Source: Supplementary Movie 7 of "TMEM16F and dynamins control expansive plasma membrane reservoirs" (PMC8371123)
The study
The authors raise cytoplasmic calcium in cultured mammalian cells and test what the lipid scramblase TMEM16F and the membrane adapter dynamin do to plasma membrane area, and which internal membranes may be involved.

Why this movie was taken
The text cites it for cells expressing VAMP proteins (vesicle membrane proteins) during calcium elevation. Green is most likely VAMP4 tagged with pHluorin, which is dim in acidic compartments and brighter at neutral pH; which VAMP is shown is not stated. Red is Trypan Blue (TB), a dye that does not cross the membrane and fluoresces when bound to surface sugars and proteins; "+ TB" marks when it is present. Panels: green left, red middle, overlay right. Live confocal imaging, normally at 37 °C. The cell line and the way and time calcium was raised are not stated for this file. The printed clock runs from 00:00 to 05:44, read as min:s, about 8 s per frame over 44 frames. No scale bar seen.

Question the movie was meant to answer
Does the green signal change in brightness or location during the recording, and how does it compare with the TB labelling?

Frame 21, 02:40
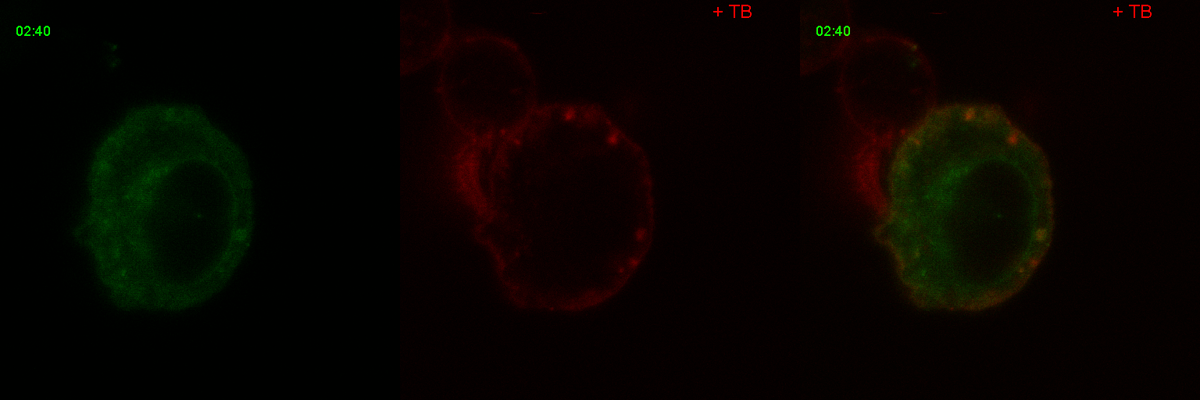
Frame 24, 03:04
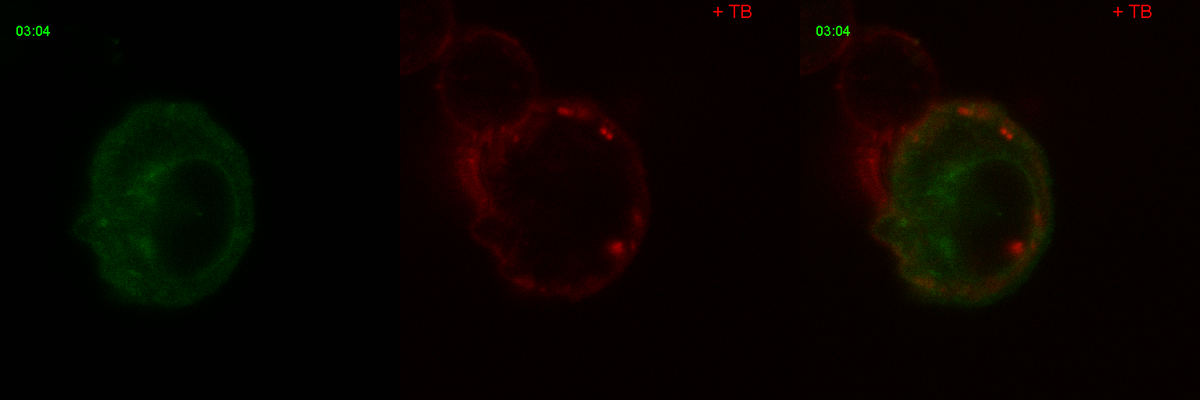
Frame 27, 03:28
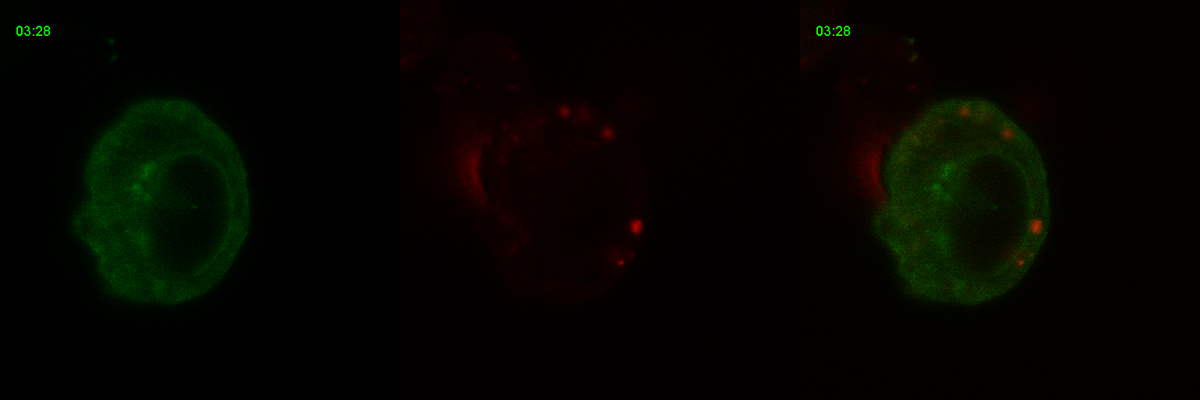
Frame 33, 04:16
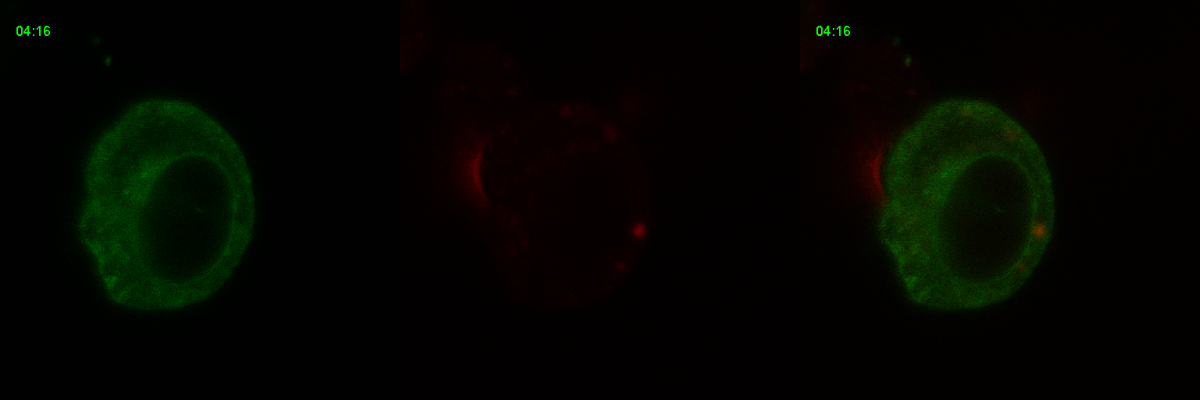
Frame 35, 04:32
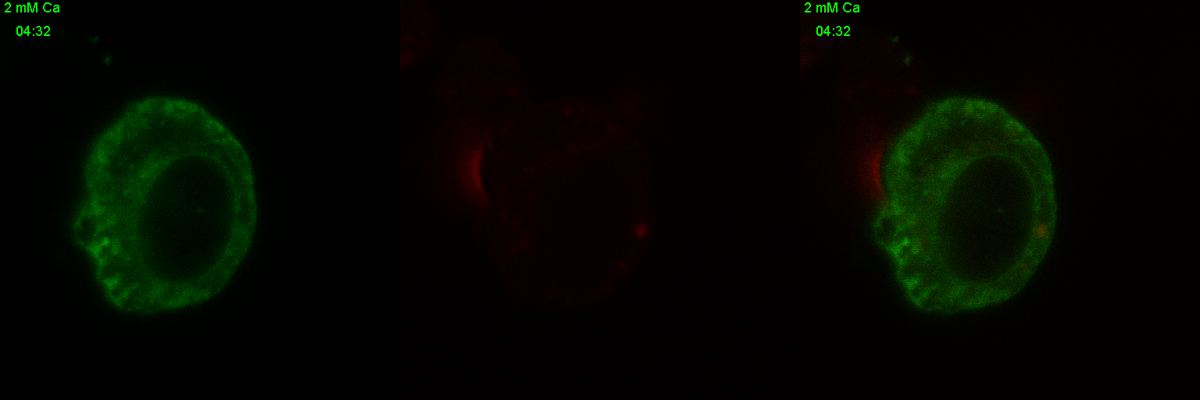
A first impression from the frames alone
A lasting surface-connected pocket that empties faster when calcium returns and refills at the same site. Frames: a dye body beside the nucleus appears in the first dye exposure after calcium, outlasts washout at 03:28, keeps about 60% of its signal for 48 s, then loses roughly a third in one interval at 04:32 after '2 mM Ca' returns. Other retained bodies fade with it. A very bright body is at about the same place at 05:20 and strengthens further over the next intervals. Inference: this may be one durable invagination with a narrow neck that calcium widens, a membrane store gated at its neck and not a sealed endosome. Alternatives are faster washout from the solution change, a focus shift, or a new pocket at the same place.

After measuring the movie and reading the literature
Trapped dye leaves faster after second calcium pulse
In one cell, dye left behind in four pockets near the cell edge leaked out slowly after washing and two to ten times faster when calcium was given again, and the largest pocket then took up dye again at the same place; whether calcium or the solution change caused this is untested.

What is missing comes first: no calcium-free solution change was made at the same stage, so the cause of the faster dye loss is untested. The evidence is one cell and one second calcium pulse.

When this cell first receives calcium, a spot bright in the green VAMP reporter forms between the nucleus and the cell edge (frames 16-20). Trypan Blue, a dye that stays outside membranes, then enters the same spot. After washing at 03:28 the cell rim clears at once, but the body keeps 53% of its signal over 48 s, draining at about 0.008 per second. When '2 mM Ca' returns, green rises across the cell in the same frame and the body loses 42% and then 37% in two intervals, about 0.063 per second. All four of four retained bodies speed up, 2 to 10 fold; two of them are faint. External debris and body width do not change, so bleaching and gross defocus are poor explanations.

Several measurements go the other way. The two brightest bodies already dip before the calcium label, in a blurred frame. In Movie 3, with no second calcium pulse, five of six bodies also sped up modestly in one window (median about 0.006 to 0.009 per second, one body to 0.034). These rates stay below those here, but show that loss is not always smooth. Green did not clearly recover as dye left.

At 05:20 the main body refills within one pixel of its last position, with four times the first-frame gain of the first exposure while the rim is 1.26-fold brighter. Same-site refilling is firm in two of four bodies; the other two were nearly empty. The signal then saturates, and a new bright body appears elsewhere.

The best reading is that calcium increased access between lasting pockets and the outside. Whether a neck stayed open and widened, as the reader proposed, or had closed and reopened, is not settled. Several Movie 3 bodies held dye but showed little refilling when dye returned, so slow loss does not prove an open neck.

The paper already argues that calcium opens dynamin-constricted invaginations. Its figure for this experiment draws one calcium pulse and no kinetics per pocket. In lung lamellar bodies, calcium entering after fusion is known to speed dye exchange through the pore. What remains new is following the same pockets through a second pulse. That makes it a new case of a known kind, real in the pixels but unreplicated.

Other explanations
1) Sealed after washout, reconnected by calcium (about 25%, inside the 55%). For: several Movie 3 bodies holding dye show little or no refill when TB returns, so retention need not mean an open neck. Against: nothing here excludes it.
2) Faster washout or flow with the calcium solution (about 22%). For: no matched calcium-free switch; dip before the label. Against: debris unchanged; little change at the calcium-off switch, a weak control.
3) Focus or shape change (about 13%). For: the cell bulges at frame 34, frame 33 is blurred. Against: loss is not recovered, width stable, main body refills at the same xy.
4) Direct calcium or charge effect on dye binding or fluorescence (about 8%). For: scrambling makes the outer face negative and TB is anionic (established knowledge). Against: no recovery after calcium removal; strong TB labelling follows.
5) Bleaching (about 2%): would not accelerate; debris constant.
Separate question, late body is a new pocket at the same place (about 15%). For: a new body appears at (152,298), and the late body is larger and touches the edge; whole-band correlation of frame 33 with 41 is only 0.08. Against: 1 px agreement and unbroken residual to frame 40.

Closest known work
PMC4265738 (opened), nearest: after lung lamellar bodies fuse, calcium entry speeds dye loss and entry through the pore via synaptotagmin-7. Left as new: a different compartment, and the same bodies followed before and after a second calcium pulse, in one cell.
PMC8371123 (source, opened): same pockets and dye, calcium opens them; lacks second-pulse emptying and refilling.
PMC12526769 (opened): calcium triggers dynamin closure of preexisting omega profiles in chromaffin cells; opposite direction.
PMC6345885 (opened): calcium expands Jurkat surface membrane with reversible FM4-64 labelling; no single pockets in the passages read.
PMC2882333 and PMC10501449 (abstracts only): post-fusion calcium in lung cells; pores of large vesicles that expand and constrict.

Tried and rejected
Bleaching, gain and splicing: external debris constant, clock continuous. First tracking jumped to neighbours or the rim in frames 21-25; redone in a check, and the a check values for 21-25 discarded. Unquenching of green as independent proof of emptying: not seen. Frame 33-to-41 band correlation 0.08 (40-to-41 0.59): no general same-site pattern shown. Strengthening after frame 42: unmeasurable, saturated. My earlier statement that Movie 3 bodies never speed up together was wrong: 5 of 6 rose modestly in one window; corrected here. My statement that all four bodies lose fastest in one and the same interval was also too strong and is withdrawn. Movie 2 (K7r dye) was viewed only.

